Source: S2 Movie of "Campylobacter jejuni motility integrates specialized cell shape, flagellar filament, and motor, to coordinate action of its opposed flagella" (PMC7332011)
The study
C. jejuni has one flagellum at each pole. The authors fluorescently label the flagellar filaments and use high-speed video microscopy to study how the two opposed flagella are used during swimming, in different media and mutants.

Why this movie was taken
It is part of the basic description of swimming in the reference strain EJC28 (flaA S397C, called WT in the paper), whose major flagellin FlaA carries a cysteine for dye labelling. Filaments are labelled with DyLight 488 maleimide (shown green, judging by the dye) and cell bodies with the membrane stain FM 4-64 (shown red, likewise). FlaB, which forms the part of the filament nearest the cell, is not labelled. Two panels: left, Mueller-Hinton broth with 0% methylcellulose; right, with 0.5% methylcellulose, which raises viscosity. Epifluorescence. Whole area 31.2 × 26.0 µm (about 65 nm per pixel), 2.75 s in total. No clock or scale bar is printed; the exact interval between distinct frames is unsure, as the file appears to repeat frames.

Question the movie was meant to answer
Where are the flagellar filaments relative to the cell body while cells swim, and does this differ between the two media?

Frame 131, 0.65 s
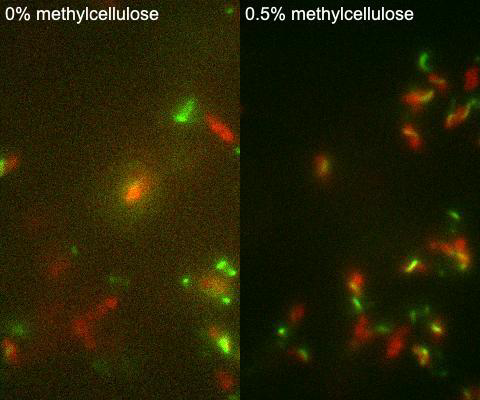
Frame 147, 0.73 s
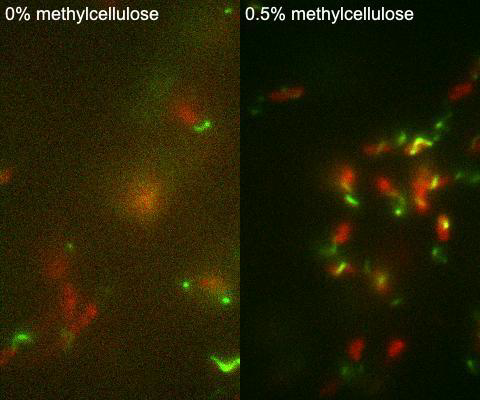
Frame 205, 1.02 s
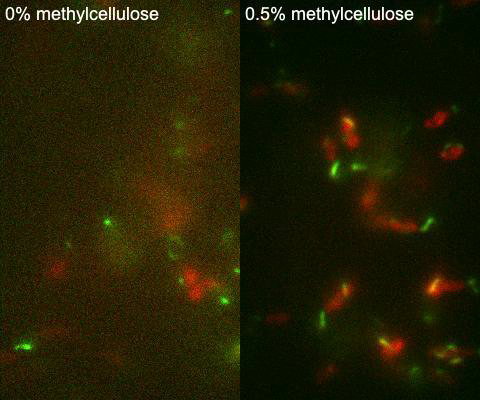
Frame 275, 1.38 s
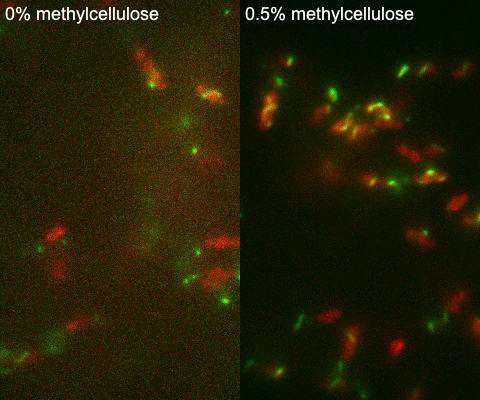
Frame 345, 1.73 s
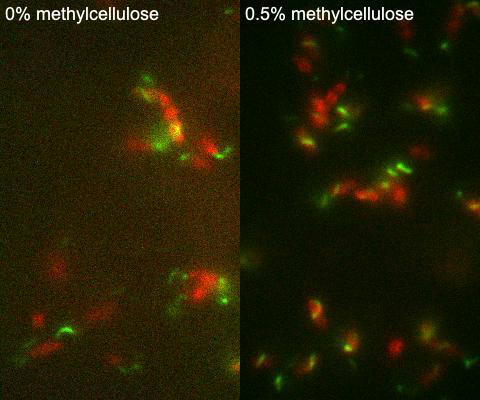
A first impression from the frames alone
Broth cells advance steadily behind a filament that stays extended ahead of them. Seen: FlaA stays in front of several moving bodies while a second FlaA segment or spot lies behind. Displacements are about 1.5 µm in 0.05 s or 2.5 µm in 0.24 s. Established: two identical outward-pushing flagella should cancel thrust. Inference: net motion needs an asymmetry, such as unequal torque or filament length, a different helical form at the front, a paused front motor, or a front motor turning the other way and pulling. The last case would be a true puller-pusher gait and not partial cancellation, and the notes do not separate these options.

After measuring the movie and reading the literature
Cells swim with flagella extended at both ends
In plain broth some Campylobacter cells advance although a labelled tail sticks out in front as well as behind; the source paper already reports this, measures its speed and calls it an unsolved mystery.

Campylobacter has a flagellum at each pole. With both filaments extended and both motors turning the same way, they should push against each other. The first reader saw broth cells travelling with a filament in front and asked whether it might pull.

First, what could not be tested: the sense of rotation was readable in none of the cells, because filaments turn near 100 Hz and frames come at 200 per second. The mechanism is therefore inferred.

The observation holds. No frames are repeated and stuck objects stay put. Four of four tracked bodies move on different headings at about 9 to 22 um/s on the authors' clock, though speed fluctuates, so 'steadily' is loose. In three of the four, every-frame sheets keep the front segment on one pole; the entering cell has two green pieces ahead and its rear outside the panel. Averages aligned to the body show FlaA at both ends and almost none over the body, so these are not wrapped cells. Only the dim cell shows a significant fast cycle in its front filament. In the left cell the front filament moves with the body wobble, so an idle front motor is not excluded there.

The interpretation is partly supported. Some asymmetry is needed by simple mechanics, but a pulling front motor is not required: three of three tracked delta-cheY cells in S21, which the authors take as CCW-only, advance with filaments at both ends at 9 to 14 um/s. The rear filament carries more FlaA signal in five of six measurable cells, in line with the paper's length suggestion, but that is not beyond chance. The dim wild-type cell goes against it, with about five times more signal in front. Focus, labelling and neighbours can distort these ratios.

The source paper has all of the main point. It counts 55% of broth cells as unwrapped, plots their speed, calls the lack of cancellation 'a mystery' and suggests different lengths or pitches. A reviewer proposed opposite rotation, and the authors answered with the delta-cheY movie. S2 Fig gives widely spread filament lengths but does not pair the two filaments of a cell. Helicobacter suis has a similar slow two-ended mode.

What remains is a small lead from one cell: direction may not always follow the larger rear filament. Length and rotation sense in many unwrapped cells at a higher frame rate would settle it. As a discovery this scores low.

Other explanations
1. True puller-pusher, front motor CW. For: C advances 0.28 s with about 5 times more FlaA signal in front. Against as a requirement: 3 of 3 delta-cheY cells do without it, if CCW-locked. Not excluded for any single wild-type cell. About 15% as the usual wild-type mode, 30% for C.
2. Paused front motor dragged along. Against: 1 of 4, C, whose front filament has a significant fast cycle; B2's front shape also changes by eye. For, or undecided: in B1 the front moves with body tilt (r 0.74), so it may be carried passively; A untested. About 10% as the general answer.
3. Front segment belongs to a neighbour. Against for 3 of 4; possible for A. About 3%.
4. Drift, flow or diffusion. Against: fixed stuck objects and four headings. About 2%.
5. Defocus or uneven labelling explains the front/rear ratios. Live, especially for C's dim rear; does not affect the main observation.

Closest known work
Nearest: PMC7332011 (opened), the source: same state, same movie, speeds, delta-cheY control and the same puzzle. Left as new: only a front/rear FlaA comparison in 6 cells, too small to conclude. PMC6158295 (opened, passages): Helicobacter suis extended/extended mode in broth, 4 of 19 runs, slower than extended/wrapped, read as opposed thrust; multi-flagellar bundles, no filament label. It also summarises Murat et al. on M. magneticum (not opened). PMC12445086 (opened, passages): C. jejuni filament length; passages returned describe wrapped swimming only. PMC7010408 (abstract opening only): cocci with pushing and pulling bundles, different arrangement.

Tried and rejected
Repeated frames: rejected. Stage drift: rejected. Rotation sense at 200 frames/s: not recoverable. B1's 21-22 Hz as true filament rate: rejected, may be body roll or alias. Skeleton lengths: rejected, upper values of 4-6 um exceed the paper's FlaA range and include merged signal. A's rear: outside the panel. First S21 track of cell E had a tracker jump in its first frames; repeated without it. Sign test on rear-heavy cells: not significant.

